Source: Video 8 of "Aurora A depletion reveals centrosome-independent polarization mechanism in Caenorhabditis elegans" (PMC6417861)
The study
The authors use RNAi, mutants, laser ablation and theory to ask how the C. elegans zygote breaks symmetry, and what the kinase AIR-1 (Aurora A) and the centrosomes do in it. In an unperturbed zygote, the posterior polarity protein PAR-2 forms a single membrane domain on the side of the sperm-derived centrosomes.

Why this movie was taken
It belongs to the laser ablation experiments. The centrosome was hit with ultraviolet pulses at the end of meiosis II, before the centrioles moved towards the cortex; the caption lists this ablation as successful. The embryo expresses GFP::PAR-2 (posterior polarity protein) and GFP::SAS-7 (centriole marker), both in the same channel, shown as one grey-scale panel. Frames are 10 s apart; the printed clock (min:s) runs from 00:00, which in the matching figure is immediately after ablation, to 12:20. No scale bar is visible, and which end is anterior is not labelled.

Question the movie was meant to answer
After the centrosome is destroyed, does PAR-2 become enriched at the cell membrane, and if so, where and when?

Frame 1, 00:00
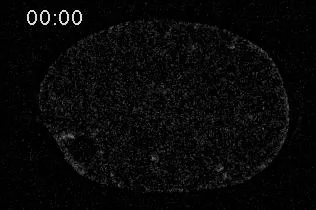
The one-cell embryo is still largely unpolarised: GFP::PAR-2 is spread through the cytoplasm, with a faint, patchy rim that is only slightly stronger at the two ends than along the sides. From other work, the cortex at this stage is held by PAR-3, PAR-6 and the kinase PKC-3, which phosphorylates PAR-2 and keeps it off the membrane. Normally the sperm-derived centrosomes mature, recruit AIR-1 and approach the cortex. Actomyosin contractility then drops locally, cortical flow carries the anterior PARs away, and PAR-2 loads there, helped by microtubules that shield it from PKC-3. The ablation removes that spatial cue and so tests whether the cortex can polarise without it, and where.

At the flattened side of one end, a round region excludes GFP, probably the maternal pronucleus forming after meiosis II. A bright streak beside it projects inward from the membrane, probably PAR-2 left at the meiotic spindle or polar-body site. If so, this is the presumptive anterior, and the paternal material would lie toward the opposite end. No SAS-7 centriole focus stands out there, but this says little about the ablation: in the embryo whose ablation failed, no unmistakable focus is in view this early either. The few cytoplasmic specks cannot be identified because both proteins carry GFP.

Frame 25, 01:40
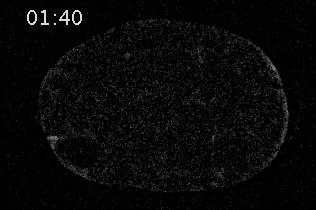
PAR-2 is beginning to load on the membrane even though the centrosome was targeted. A broad, weak arc rises above the cytoplasmic level at the end opposite the presumed maternal pronucleus within about the first minute and persists. PKC-3 exclusion is probably weakening there, but a residual centrosomal cue and a centrosome-independent bias toward the curved pole both remain possible. No SAS-7 focus is resolved beside the arc, and one plane cannot exclude one.

Near the maternal pronucleus, membrane signal also persists, so PAR-2 is not yet confined to one side. The bright streak that projected inward from this cortex is longest at 00:20–00:30 and shortens to a stub by 01:40, while the flattened cortex rounds out. This is probably a membrane fold or meiotic remnant retracting at the polar-body site rather than new PAR-2 loading. The GFP-excluding region beside it looks larger, consistent with pronuclear growth after meiosis, although movement through the focal plane could contribute.

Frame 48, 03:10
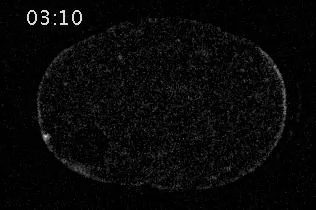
PAR-2 is now loading at both ends, though unequally. The arc at the pole opposite the maternal pronucleus becomes sharper and more continuous. At the pronuclear end, signal gathers first along the flank beside the pronucleus, from about 01:50, and a weak rim appears over the rest of that pole from about 02:20–02:40, at roughly half the strength of the far arc; most of the lateral membrane stays low. Two separated regions argue against a single surviving centrosomal cue. In embryos lacking AIR-1, PAR-2 likewise loads at the anterior pole or both poles (PMC7848089, PMC6584329). Curved membrane is one proposed reason; microtubules of a meiotic spindle remnant, which can shield PAR-2 from PKC-3, are another and could act only at the pronuclear end. PKC-3, microtubules and cortical flow are not visible here. The far pole remains stronger, so a residual cue there is not excluded.

The bright stub at the polar-body site condenses into a compact surface spot, probably a meiotic or polar-body remnant. The maternal pronucleus stays beside this cortex.

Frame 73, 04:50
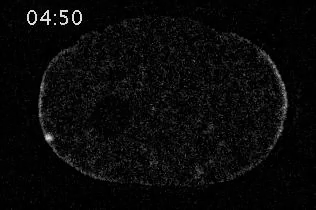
PAR-2 consolidates as two polar domains rather than resolving into one. Around the pronuclear pole, the rim roughly doubles in strength from about 03:40 and becomes continuous, extending clearly to both sides of the persistent polar-body-site spot. The opposite arc strengthens more slowly, so the pronuclear domain catches up from about half to nearly nine-tenths of its strength, while the lateral membrane remains low. With neither pole displacing the other, PKC-3 probably still holds the cortex between them, though it is unlabelled. The thick, hazy signal beside the pronucleus at 03:10 thins into an ordinary rim by 03:40, so part of that local peak was transient, perhaps obliquely viewed membrane.

From about 03:30, shallow dents form along one lateral side, and by 04:50 two flank a bulging PAR-2-poor stretch. This suggests actomyosin contractility there, but myosin and flow are not visible; in the air-1(RNAi) embryo of the same study, similar dents also flank a PAR-2-poor middle.

The maternal pronucleus moves inward from the cortex toward the long axis. Cytoplasmic flow or residual microtubules could carry it, so this movement alone does not show that a sperm aster survived.

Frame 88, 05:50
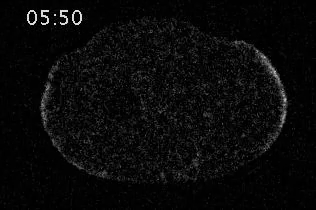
The embryo keeps two PAR-2 domains while its cortex between them deforms more strongly. Along one lateral side, both dents deepen, most clearly from 05:30, and the PAR-2-poor stretch between them bulges further. Each dent lies near the edge of a polar domain; at the far pole, the bright arc ends at the shoulder beside it. In normal zygotes, anterior-PAR cortex is the more contractile, and a pseudocleavage furrow forms near its border with PAR-2. A two-border version of that arrangement probably operates here, although PKC-3, myosin and flow are unlabelled. The opposite side remains much smoother.

The far arc brightens along the flank next to its dent without spreading past it. This could be further loading or PAR-2 concentrated by cortical movement.

The polar-body-site spot dims from about 05:20 and is no longer distinct by 05:50. The rim there also blurs and the pronucleus, clear at 05:30, becomes hard to see, so a shift in focal plane probably contributes. Neither loss shows that PAR-2 left that pole or the nuclear envelope broke down.

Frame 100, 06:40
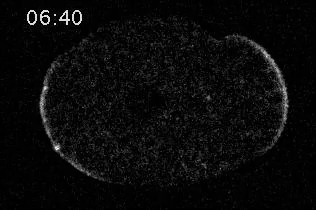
The zygote maintains PAR-2 at both poles, and the two domains stay closely matched. From 06:00 the rim near the maternal pronucleus is sharp again and runs along its smoother flank, so its blurring at 05:50 was mainly focal and PAR-2 had not left. The lateral cortex between the domains stays low, probably still protected by unlabelled PKC-3.

Contractility becomes lopsided. The dent beside the far domain tightens into a notch about 4% of the embryo's length deep, with PAR-2 reaching its lip, while the dent beside the pronuclear domain flattens. This probably reflects an actomyosin-driven pseudocleavage-like ingression strengthening at one border and relaxing at the other.

A GFP-poor area, probably the maternal pronucleus, lies nearer the cell centre by 06:40. A small cytoplasmic speck between it and the far pole, faintly followable since about 01:40, drifts toward the long axis and is clearest at 06:40. It could be a SAS-7 remnant or a PAR-2 aggregate; it is well below the SAS-7 foci seen in the embryo whose ablation failed, so it does not by itself contradict successful ablation. A bright spot on the pronuclear-side membrane, faint at 06:30, is probably a local PAR-2 cluster or polar-body-related material.

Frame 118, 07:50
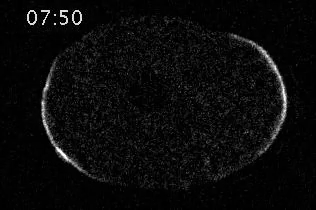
The zygote stabilises its bipolar state as cortical contraction subsides. The notch beside the far domain opens progressively from about 07:10 and is only a shallow shoulder by 07:50, yet PAR-2 still ends near it and does not spread into the lateral cortex. The domain edge therefore does not depend on a deep ingression; antagonism from unlabelled PKC-3 probably holds it. Normal zygotes likewise relax the pseudocleavage furrow as polarity passes from establishment to maintenance, so the cell cycle is probably advancing here without the centrosomal cue.

Both PAR-2 rims become brighter and sharper against the cytoplasm, consistent with continued loading, though focus may contribute. The spot on the pronuclear-side membrane enlarges, projects inward at 07:10–07:20, then gives way to a short bright streak along the surface by 07:40. A PAR-2-rich membrane fold flattening out would explain this, as would polar-body-associated membrane.

The probable maternal pronucleus remains near the cell centre. The cytoplasmic speck fades after 07:00 and is no longer distinct by 07:50, leaving its identity unresolved.

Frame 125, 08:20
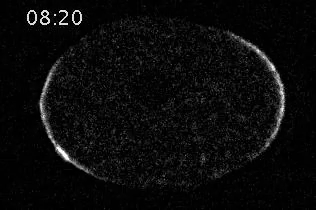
The zygote finishes relaxing its cortex while keeping PAR-2 at both poles. The remaining shoulder beside the far domain smooths out by 08:10–08:20, leaving a nearly regular oval. The PAR-2 edge there barely moves, and the lateral membrane stays low on both sides. This strengthens the view that the boundary no longer needs the ingression: mutual antagonism with the unlabelled anterior PARs probably maintains it. The two rims stay comparable in strength, with no sign of one pole outcompeting the other.

The bright streak on the pronuclear-side membrane holds its place, so it is a stable local PAR-2 concentration or attached membrane rather than a fold that has fully flattened.

The probable maternal pronucleus is clearly round near the cell centre at 08:10 and only slightly fainter at 08:20, still clearly darker than the cytoplasm. That dip is no larger than earlier focal flickers, so there is no sign of nuclear envelope breakdown. A faint cytoplasmic speck recurs near the smoother lateral cortex; it cannot be assigned to SAS-7 or PAR-2.

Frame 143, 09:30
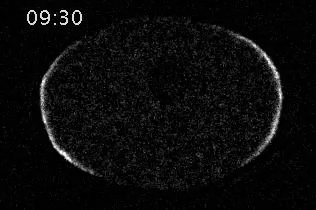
The zygote keeps its bipolar state, with PAR-2 at both poles and neither domain gaining at the other's expense more than a minute after the cortex relaxed. Two edges creep outward: far-pole PAR-2 reaches a little further along the smoother flank, and a faint rim extends at the pronuclear domain's shoulder on the formerly dented flank. The far domain's edge at the old notch stays put, so relaxation of the notch did not release PAR-2 into that cortex. PAR-2 probably spreads modestly until unlabelled PKC-3 stops it; small shape changes or focus could contribute, and the lateral membrane between the domains stays low.

The bright streak on the pronuclear-side membrane varies in brightness but keeps its place and stays clearly above the neighbouring rim, fitting a lasting PAR-2 concentration or attached membrane.

The GFP-excluding region, probably the maternal pronucleus, stays visible from 08:30 to 09:30 and drifts past mid-cell toward the formerly dented flank. Its envelope therefore probably remains intact and the zygote is still before mitotic entry, with both domains maintained.

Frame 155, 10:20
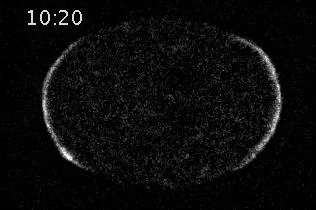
The zygote maintains its two PAR-2 domains, and nothing suggests that one is about to win. Their edges shift in a coordinated way: the far domain keeps advancing along the smoother flank and the pronuclear domain along the formerly dented flank, diagonally opposite, while each domain's other edge retreats slightly. The creep is therefore not a simple outward expansion. Slow cortical flow, the embryo turning relative to the plane, or local changes in the balance between PAR-2 binding and removal by unlabelled PKC-3 could produce it; the lateral cortex stays PAR-2-poor.

One patch on the pronuclear domain's flank stands out again from about 09:40 and persists, becoming more compact. Local PAR-2 clustering or a small membrane fold could produce it. It stays part of an existing domain, with no sign of a new polarity site.

The larger GFP-poor area, probably the maternal pronucleus, remains as GFP-poor at 10:20 as before, though its outline is less crisp. A second, weaker area lies beside it across the cell's short axis from about 10:00 and is distinct at 10:10–10:20, possibly the other pronucleus. Nothing here shows nuclear envelope breakdown.

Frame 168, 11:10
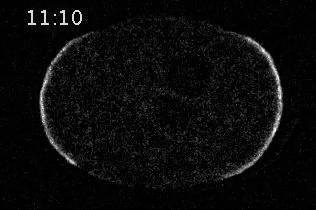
The zygote keeps both PAR-2 domains more than 11 minutes after ablation, while two nuclei now probably lie side by side near its centre. The larger GFP-poor area fades briefly at 10:30 and returns by 10:40; by 11:10 a smaller one lies next to it across a thin strip of cytoplasmic signal. These are probably the maternal and paternal pronuclei, which exclude GFP::PAR-2. Sperm asters normally bring the pronuclei together, and migration fails when the centrosome protein SPD-5 is depleted (PMC9799973), so residual microtubules remain a possibility; flow is another. Yet no SAS-7 focus appears beside them, whereas two bright ones are in view by this clock time in the embryo whose ablation failed. That supports loss of intact centrioles, although one plane cannot prove it.

The bright flank patch shortens and by 11:10 merges into the sharply ending edge of its own, pronuclear domain, consistent with a dispersing PAR-2 cluster or a flattening fold. The far domain advances faster along this same flank, by roughly 14° around the cell's outline since 10:20. Sharper focus probably explains the thinner rims at 11:10. The lateral membrane stays PAR-2-poor, so the two domains remain separate, probably held apart by unlabelled PKC-3.

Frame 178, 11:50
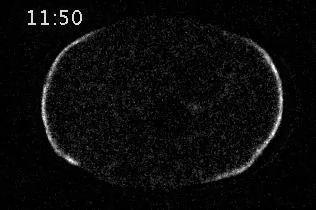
The zygote still holds PAR-2 at both poles, now nearly 12 minutes after ablation, and the domains continue to shift: the far domain advances further along the smoother flank and the pronuclear domain along the opposite flank, while the far domain's edge at the old notch retreats slightly. The lateral membrane between them stays PAR-2-poor.

The larger pronucleus is clearly round at 11:30, edged by faint GFP signal, but weakens at 11:40 and is ill-defined by 11:50. The smaller, second pronucleus beside it stays GFP-poor. Nuclear envelope breakdown would let GFP::PAR-2 enter the larger one like this, but earlier losses of contrast reversed and only one nucleus is affected, so drift from focus is at least as likely. A diffuse patch of GFP appears between the two nuclei at 11:50; it is hazier than expected for a single SAS-7 centriole and may be cytoplasm.

The cortex also deforms again: the far domain's smoother flank flattens abruptly at 11:50, leaving a corner beside it. Renewed contractility could do this, but PAR-2 remains continuous across it. The bright patch at the edge of the pronuclear domain stands out a little again from 11:30, so it had not fully dispersed.

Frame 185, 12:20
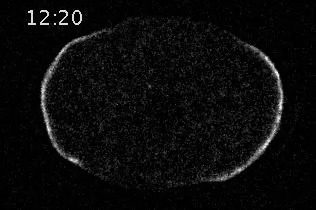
The zygote ends the recording with PAR-2 still at both poles, so neither domain has won 12 minutes after ablation. PAR-2 loaded first at the pole away from the presumed maternal pronucleus, then at the pronuclear pole. That fits centrosome-independent loading at the curved poles, perhaps helped at the pronuclear end by meiotic remnants, and presumably bounded by unlabelled PKC-3 along the PAR-2-poor lateral cortex. In the embryo whose ablation failed, PAR-2 instead kept one domain on the side of the SAS-7 foci. A residual early cue at the first pole cannot be excluded.

The cortex is active again. The flank that flattened at 11:50 rounds out by 12:20, while shallow bends appear near several domain edges, leaving the PAR-2-poor band slightly bulged between the poles. Stronger actomyosin tension there or at the borders is a likely cause, but no deep furrow forms.

The larger pronucleus keeps fading and cannot be made out by 12:10. The GFP-poor area still visible at 12:00–12:10 is the smaller, second one, and it too is faint at 12:20. The larger nucleus may have left the plane or begun envelope breakdown; mitotic entry stays unresolved. The diffuse GFP patch does not persist, and the small central speck at 12:20 cannot be assigned to SAS-7 or PAR-2.

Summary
In a normal zygote, the sperm-derived centrosomes mark one side of the cortex, where PAR-2 displaces the anterior PARs. Here, after centrosome ablation, the zygote placed PAR-2 at both poles. At 00:00 PAR-2 was mostly cytoplasmic, with only a slightly stronger rim at the two ends. A weak domain appeared within about a minute opposite the presumed maternal pronucleus. At the pronuclear pole a faint rim appeared from about 02:20–02:40 and rose clearly from about 03:40. By 04:50 both were continuous, and by 07:50 both were bright and similar in strength.

The lateral cortex between them stayed PAR-2-poor, probably because unlabelled PKC-3 excludes PAR-2 there. Dents on one flank, probably actomyosin-driven, appeared from about 03:30, deepened to a notch at 06:40 and relaxed by 08:20. The maternal pronucleus travelled about half the embryo's length, leaving the cortex after 03:40 and passing mid-cell around 09:00–10:00; a probable second pronucleus lay beside it from about 10:00. From about 08:30 one edge of each domain advanced and the cortex later bent again, but neither domain won. The larger pronucleus faded after 11:30 while the second stayed visible to 12:10, so mitotic entry was not resolved.

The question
Yes: PAR-2 becomes enriched at the membrane, at both poles. It rises at the pole opposite the presumed maternal pronucleus within the first minute or so, and at the pronuclear pole weakly from about 02:20–02:40 and clearly from 03:40–04:30. Both domains are unmistakable at 04:50, strong at 07:50, and persist to 12:20.

The movie answers where and when clearly for this embryo and focal plane. It answers why only partly. In the embryo whose ablation failed, a single PAR-2 domain formed on the side of bright SAS-7 foci, which were obvious from about 06:00; here no comparable focus appears at any time. This supports successful ablation, though one noisy plane cannot prove it, and early absence is uninformative. Two domains argue against a single surviving centrosomal cue, but residual material could have favoured the earlier pole and meiotic remnants the later one (PMC7848089). PKC-3, AIR-1, microtubules and myosin are not visible.

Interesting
1. The domain edges shift in the same rotational sense. Between about 08:30 and 12:20 each domain advances by roughly 25–30° around the outline along one flank, diagonally opposite the other's, while their other edges retreat by 5–10°. The pronuclear pair also tilts the same way after 11:20. The zygote cortex is known to flow chirally (PMC4269833); that, or the embryo turning through the plane, could contribute. The bright patch on the pronuclear domain does not follow, which argues against simple in-plane rotation. Confidence is high for the shift and low for its cause. Volume imaging with labelled myosin would test this.

2. Transient dents lie near the borders of both domains (03:30–06:40), stronger on one flank. Each border may organise its own pseudocleavage-like contraction; the air-1(RNAi) embryo shows similar dents. Confidence is moderate. Imaging NMY-2 and PAR-6 with PAR-2, and depleting NMY-2, would test this and whether the borders persist without contraction.

3. The presumed maternal pronucleus migrates and pairs with a second nucleus despite ablation, although SPD-5 depletion blocks pronuclear migration (PMC9799973). Acentrosomal microtubules or cytoplasmic flow could carry it, or a remnant aster could pull it; a faint speck that drifts inward from about 01:40 to 07:40 is one candidate remnant. Confidence is high for the movement and low for the mechanism. Tubulin and histone markers, with nocodazole treatment or dynein depletion, would separate these.

